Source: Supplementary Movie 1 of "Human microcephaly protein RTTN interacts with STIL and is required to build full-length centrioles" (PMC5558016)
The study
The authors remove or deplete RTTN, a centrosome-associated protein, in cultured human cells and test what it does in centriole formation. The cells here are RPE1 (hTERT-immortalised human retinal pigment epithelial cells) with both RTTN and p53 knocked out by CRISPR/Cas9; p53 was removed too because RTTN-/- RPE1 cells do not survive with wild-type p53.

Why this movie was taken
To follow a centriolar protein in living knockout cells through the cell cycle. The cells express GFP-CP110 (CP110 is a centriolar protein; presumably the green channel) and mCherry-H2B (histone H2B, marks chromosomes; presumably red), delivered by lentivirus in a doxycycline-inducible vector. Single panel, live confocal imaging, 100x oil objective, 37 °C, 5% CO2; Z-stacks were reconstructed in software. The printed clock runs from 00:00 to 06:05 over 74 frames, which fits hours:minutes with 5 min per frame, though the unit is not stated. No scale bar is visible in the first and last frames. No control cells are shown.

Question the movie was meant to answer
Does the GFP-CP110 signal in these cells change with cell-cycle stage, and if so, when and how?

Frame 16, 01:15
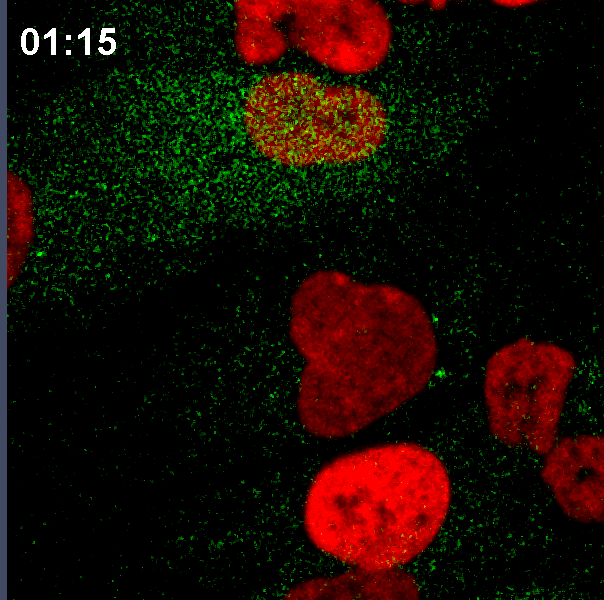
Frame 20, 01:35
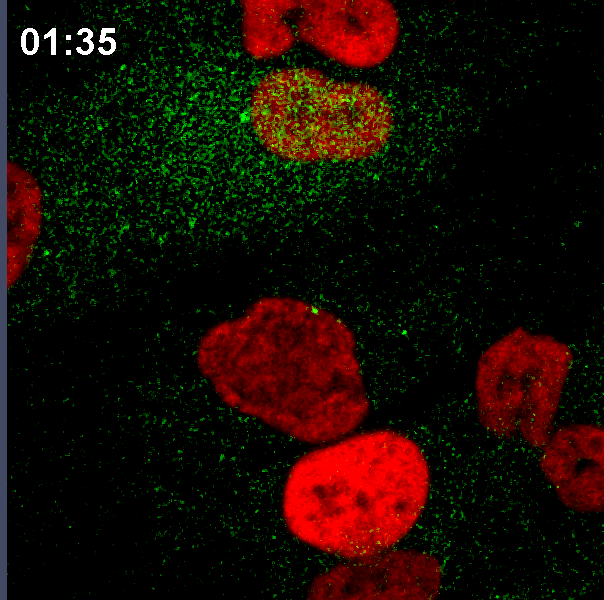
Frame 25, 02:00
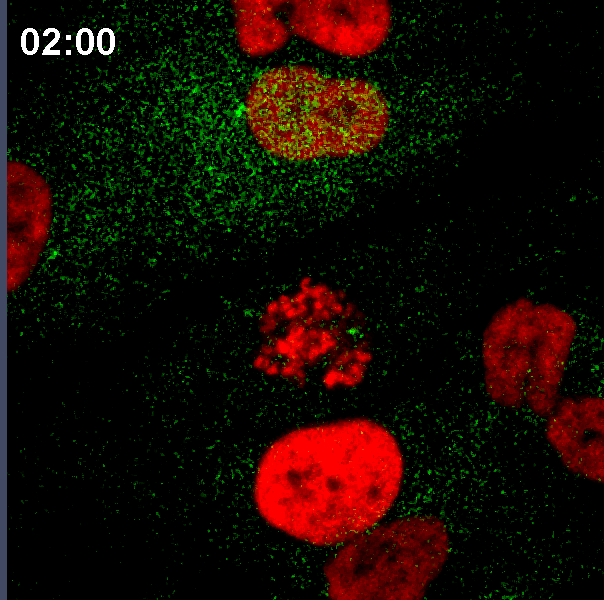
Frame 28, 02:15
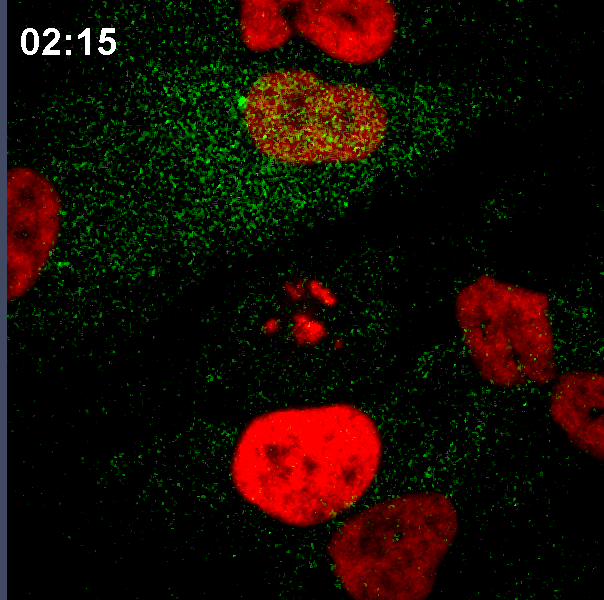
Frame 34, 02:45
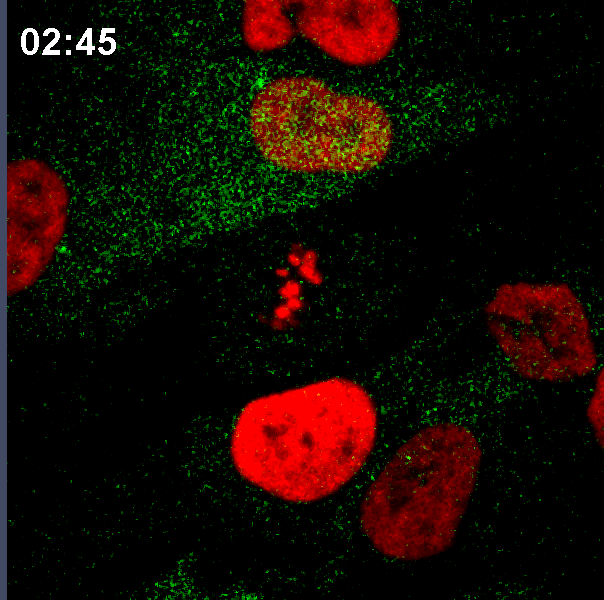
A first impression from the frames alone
The last CP110 focus seems to loosen into a patch of specks before it disappears, which looks like break-up more than clean uncapping. Seen: at 01:40 the close-up shows two clear foci plus about two weaker specks nearby. At 01:50 one prominent focus has a small partner, at 02:00 the signal is a small diffuse patch beside the chromosomes, and at 02:05 it is a group of adjacent specks; it is not distinguishable at 02:10. Inference: an assembly that only shed CP110 might be expected to dim in place, whereas a disintegrating centriole-like body could scatter CP110-bearing pieces. Established: human cells lacking delta- or epsilon-tubulin make centrioles that disintegrate around mitotic passage. The specks are close to background grain in size, and rounding or defocus also widens a spot, so the sequence is suggestive only. Intermediates of this kind would help separate disassembly from protein release.

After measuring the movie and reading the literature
CP110 spot widens before vanishing; break-up unproven
In one dividing cell lacking RTTN, the last bright spot of the centriole protein CP110 is clearly wider in a single frame and gone five minutes later, but most of the chromosome signal leaves the recorded plane in the same minutes, so the movie cannot tell break-up from a loosening cluster that passes out of view.

What cannot be decided comes first. The claim of break-up needs a test that tells pieces from a smooth patch, a marker of the centriole wall, and the whole depth of the cell. The first I could run, and it has no power: with this movie's grain, four spots, eight spots and a smooth blob give overlapping speck counts, and the real patch fits all three. The other two do not exist in the published movies.

What is seen, in one of one mitotic cell of Movie 1, is a change of shape. Between 01:55 and 02:05 the radius holding half the light of the last CP110 focus goes from about 3 to 6 pixels, roughly 0.4 to 0.8 um, and its centre dims to a third, with no fall in total signal. The patch is far above background grain, and neighbouring foci stay bright. The widening is clear in one frame only. Under other choices of centre and background, frame 26 spans 4.75-7.0 pixels, while frame 23 can reach 6.0 and an interphase frame 5.25. Nor is it one-way: a loose patch is present at 01:45 and the tightest bright spot follows at 01:55.

The disappearance is less secure than it looks. In the same frames the chromosome signal falls about six-fold. Its area shrinks eight-fold without the rise in brightness that compaction alone would give, and few pixels clip. The recorded depth evidently no longer holds the whole rounded cell. A patch two or three times thinner would also be missed. Loss from view is not loss from the cell.

Movie 2 does not repeat the sequence (0 of 1 cell). Its main CP110 focus keeps its width, loses its signal within two frames, and does so about 45 minutes before the nuclear outline goes.

My reading, which is inference, is that several procentriole bodies form one cluster that loosens at a forming spindle pole and leaves the plane (50%). Foci do come together and part earlier, and fixed cells of this knockout genotype carry CEP120-positive bodies at diffuse mitotic poles. The authors' report that the bodies are largely gone in mitosis speaks against it. Break-up is 20%, CP110 release 15%, optics alone 15%.

The paper states gradual disassembly on mitotic entry, and its figure jumps from 115 to 160 minutes, over the wide patch. The nearest opened work shows fragmentation after metaphase in tubulin mutants, with a wall marker. What remains new is one widened frame in one cell.

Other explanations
1. True break-up with CP110-bearing pieces, about 20%. For: wider patch with the total kept. Against: not seen in Movie 2; related mutants fragment after metaphase. The specks are neutral: several spots and a smooth blob give overlapping counts. Missing test: a wall marker. 
2. CP110 release or degradation with the body intact, about 15%. For: Movie 2 dims at constant width; release into a local cloud would also look wide. Against: the Movie 1 total does not fall before frame 27. A fall of CP110 in G2/M is recalled background; a check found no primary paper. Missing test: the same. 
3. Optics alone (defocus, motion in the scan, stack reconstruction), about 15%. For: H2B loss in the same frames; the wide state is clear in one frame. Against: confocal defocus should lower the total; clipping in frame 24 weakens this. Missing test: raw z-stacks. 
4. Background grain alone: excluded for the patch.

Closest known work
Nearest opened: PMC11896610. TUBD1/TUBE1 mutant centrioles, with wall marker, CP110 and SAS-6 in expansion microscopy, over-elongate in prometaphase and are absent or fragmented after metaphase. Same: mutant centrioles lost through mitosis. Differs: gene, later timing, has a wall marker. 
PMC5558016 (source; passages opened): same cell, gradual disassembly stated; no intermediate or measurement. 
PMC5653238 (passages opened): futile cycle in TUBD1/TUBE1 null RPE1; most mitotic cells still have centrioles, lost into G1. 
PMC8229632 (opened): same knockout genotype, fixed mitotic cells, CEP120-positive PPBs at diffuse poles; argues that some PPBs survive mitotic entry. 
PMC6141234, PMC5007451, PMC11127918: abstract openings only. A CPAP-insufficiency paper on fragmenting centrioles is cited in PMC11896610 but was not found by search. 
Left as new: only that, in one RTTN-null cell, the CP110 focus is wider in one frame before it leaves the image.

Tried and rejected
My earlier statement that the specks are shown to be grain: withdrawn. A power check shows the test cannot separate 4 or 8 spots from a smooth blob, so separate pieces are neither shown nor excluded. My earlier statement that the radius simply doubles: narrowed to one clear frame with touching ranges. My frame-24 H2B value: corrected from 1,235 to 1,340. Patch as grain: rejected. Focus jump or bleaching: rejected. Fixed-aperture second moments: unstable, gave zeros. First H2B tracking merged nuclei. One-way loosening from frame 21: rejected, since frame 24 is tight.

